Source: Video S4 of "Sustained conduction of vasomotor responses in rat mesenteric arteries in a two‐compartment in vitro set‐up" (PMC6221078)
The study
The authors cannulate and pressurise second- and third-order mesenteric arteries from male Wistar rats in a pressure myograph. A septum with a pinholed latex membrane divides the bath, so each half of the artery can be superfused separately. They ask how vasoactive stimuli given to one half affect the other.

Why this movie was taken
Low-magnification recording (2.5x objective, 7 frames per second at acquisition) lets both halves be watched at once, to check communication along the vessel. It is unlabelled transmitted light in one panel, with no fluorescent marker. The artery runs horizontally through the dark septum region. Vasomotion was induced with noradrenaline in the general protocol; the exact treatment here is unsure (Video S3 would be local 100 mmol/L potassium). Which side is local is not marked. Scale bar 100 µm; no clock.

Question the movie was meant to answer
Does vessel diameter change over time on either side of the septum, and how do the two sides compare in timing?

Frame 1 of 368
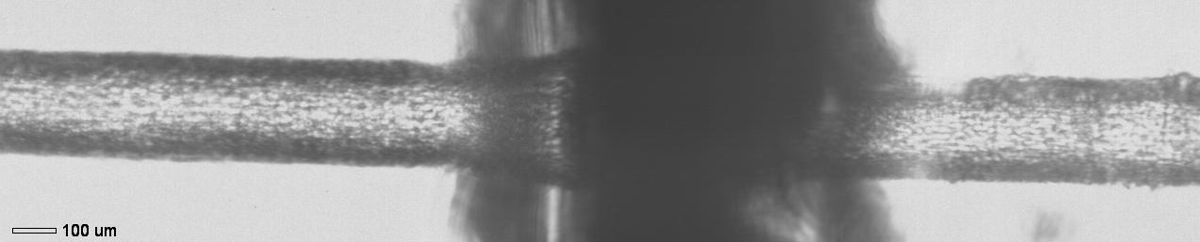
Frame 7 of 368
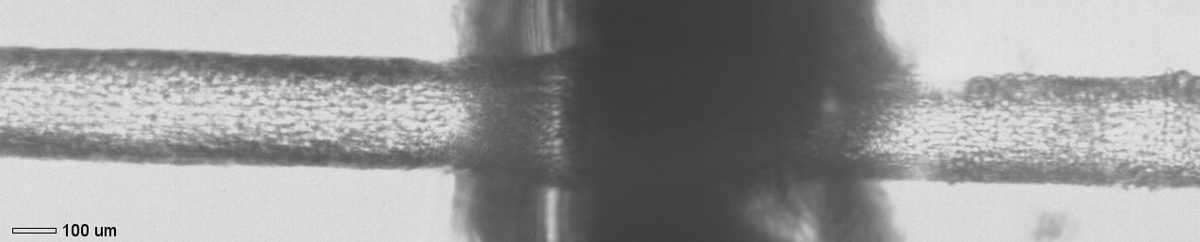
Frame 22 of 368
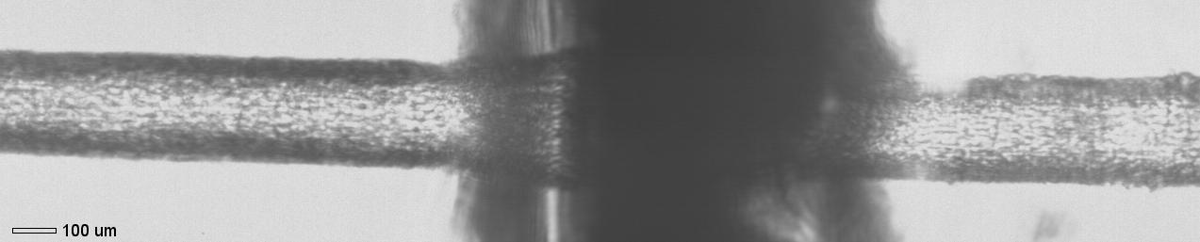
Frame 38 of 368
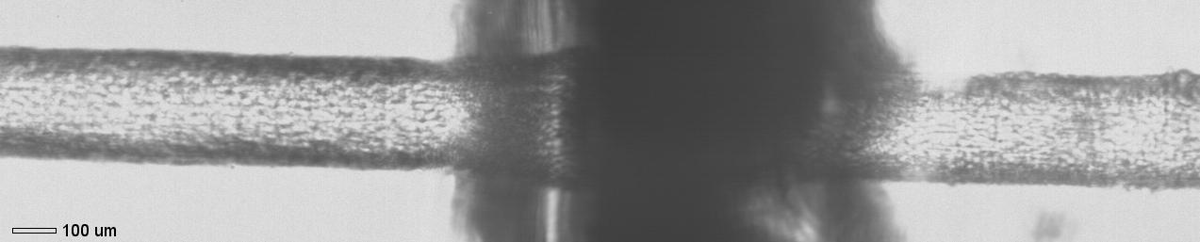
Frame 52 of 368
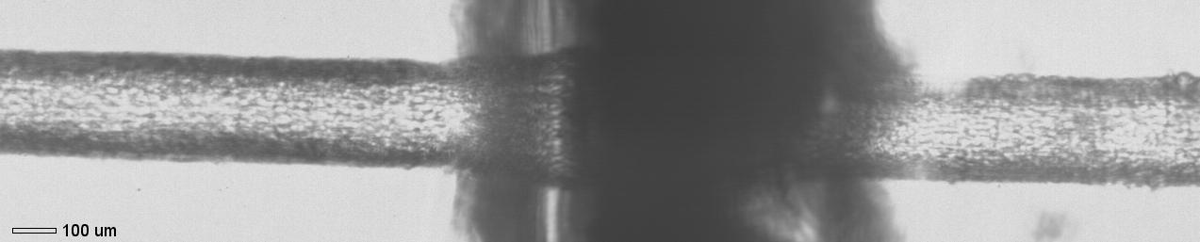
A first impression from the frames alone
Order of the two halves reverses and their phase drifts, as in two oscillators about 3% apart in period. Seen and measured in the notes: the rougher half trails by 1-2 frames in the first cycle, is in step in the second, then leads by about 1, 2, 3 and 3-4 frames. By frame 184 it is dilating while the smoother half still holds tone. Peaks average about 30.5 frames apart in the smoother half and 29.5 in the rougher. Established: gap junctions in this type of artery can carry current along the wall and entrain vasomotion, so a common period might be expected. Inference: the wall under the septum does not rigidly lock the halves, although each visible half stays nearly synchronous internally. Neither a fixed conduction delay nor one shared pressure cycle explains a reversal on its own. If the periods hold, a full phase slip would take roughly 900 frames (about 2 min at 7 frames/s), so this clip shows only a small part of it. A snapshot of one or two cycles could be mistaken for conduction in either direction.

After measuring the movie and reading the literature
"Synchronised" artery halves slip past each other
In the paper's own example of synchronised artery pulsing, the two halves beat at slightly different rates over six beats, so the half that dilates second at the start dilates first by the end.

Noradrenaline makes small arteries pulse rhythmically. The authors watched two halves of one artery either side of a membrane and took their shared rhythm as a sign that cells still communicate beneath it. No file here tests that cause: there is no membrane-free, gap-junction-blocked or long recording. What follows is one artery over six cycles, with weaker support from a second.

At the first dilation the right half trails by about 1.5 frames; at the second they coincide; by the sixth the right leads by 3 to 4 frames. Rising and falling flanks, peaks, each wall alone and sliding Fourier phase all show the reversal. The right half keeps a period near 29.5 frames; the left shortens from 30.9 to about 30.4. All 12 right strips drift 3.5 to 4.5 frames while all 22 left strips stay within one frame of their mean. The left half is not rigid, though: its ends drift 1.5 frames apart. The first reader's observation is confirmed.

The file is a loop: frames 185-368 replay the first 184, so nothing later can show locking or a full slip.

A constant conduction delay or a single pressure wave cannot alone reverse order. The halves were therefore not held at a fixed phase during this clip; whether they stay unlocked is open. The left half quickens as it is overtaken, and its septum-side tissue shifts towards the right half's timing. That suggests weak coupling, but independent wander would look similar, and early on that tissue lags both halves. Fitted coupling ranges from locking (dilation flanks) to compatible with none (constriction flanks). 'Two oscillators 3% apart' describes the clip; it does not prove two stable periods.

S1, the other vasomotion movie, drifts in the same direction by peaks and detrended phase, about five frames in 46. Its raw constriction crossings do not reverse, so I count it as weak.

The paper plots the drift without remarking on it. Figure 4D matches this file: twelve peaks, periods of about 29.7 and 30.6 frames, and a stretched interval in trace A where the loop restarts. The dashed lines sit on cycles with only a small lag. Its 1 s bar implies 14.6 frames per second against 7 in Methods, so times in seconds are unsafe.

In the nearest paper opened, blocking gap junctions leaves rat mesenteric activity asynchronous (PMC6169741). What remains new is a reversing order between two halves without a blocker. The physics is familiar; the useful caution is that near-equal rhythms in a short clip do not establish tight coupling.

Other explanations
1. Transient approach to locking at a non-zero phase (about 20%): dilation crossings decelerate (quadratic 0.113 +/- 0.018) and their fit permits locking; constriction crossings do not decelerate (0.029 +/- 0.029). Undecided.
2. Slow independent wander of the rhythms, from drug or temperature differences between compartments (about 20%): fits the left half's period change and cannot be separated from weak coupling here.
3. Fixed conduction delay or one shared pressure wave: excluded as the sole cause, since neither reverses order.
4. Measurement artefact (threshold, one wall moving, texture, stage drift): unlikely in this movie; several measures agree, and both halves share each frame, so dropped frames cannot create a relative drift.
5. Loop artefact: the replay from frame 185 is real but lies after the finding.
6. In S1, changing baseline or waveform: a serious caveat. Raw dilation crossings shift from +4 to -7 while constriction crossings stay near +1. Detrended phase and peaks still drift.
7. Ordinary drift inside any artery, unrelated to the septum: the left half alone shows 1.5 frames of internal drift, and there is no membrane-free control.

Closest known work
Nearest opened result: PMC6169741, rat mesenteric artery in TEA/BayK 8644; the gap-junction blocker 18beta-GA stops spread of waves and leaves asynchronous activity. Same principle of coupling-dependent coordination. New here: two largely coherent halves, under noradrenaline and without a blocker, with different periods and a reversing order.
PMC6221078 (source, opened by passages and figures): same movie, called synchronised; no drift reported.
PMC12715225 (opened): phase lag of ~0.1 Hz vasomotion along rat middle cerebral artery, proximal leading; a lag, not a reversal.
PMC4188025 (opened): uniform synchronous calcium and vasomotion along mouse ear arterioles; no drift.
PMC7600536 (abstract only): connexin45 loss uncoordinates lymphatic contractions.
PMC4740389 (abstract only): weakly coupled phase-oscillator model of gut pacemakers with a frequency gradient.
That weakly coupled oscillators with different periods drift is general established theory.

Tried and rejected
Followed the phase through the dark septum: signal is 2-4 times noise between x=570 and 780, with a non-monotonic profile probably contaminated by scattered light, so I do not say where the slip occurs. Septum-side left tissue lags both halves at the start, so a simple interpolation between two phases fails. Right-half phase gradient is too noisy to use. Using frames 185-368 as more cycles was rejected: they are a replay. Coupling strength from a two-oscillator fit was rejected as a number because the measures disagree (1.04, 0.29, 0.67). Raw crossings in S1 disagree between flanks. A check stopped on an indexing error; the strip drift and septum parts were redone in a check, the other-threshold check was not. Extrapolation to a full slip of ~900 frames is arithmetic only, 1 or 2 min depending on the time calibration.

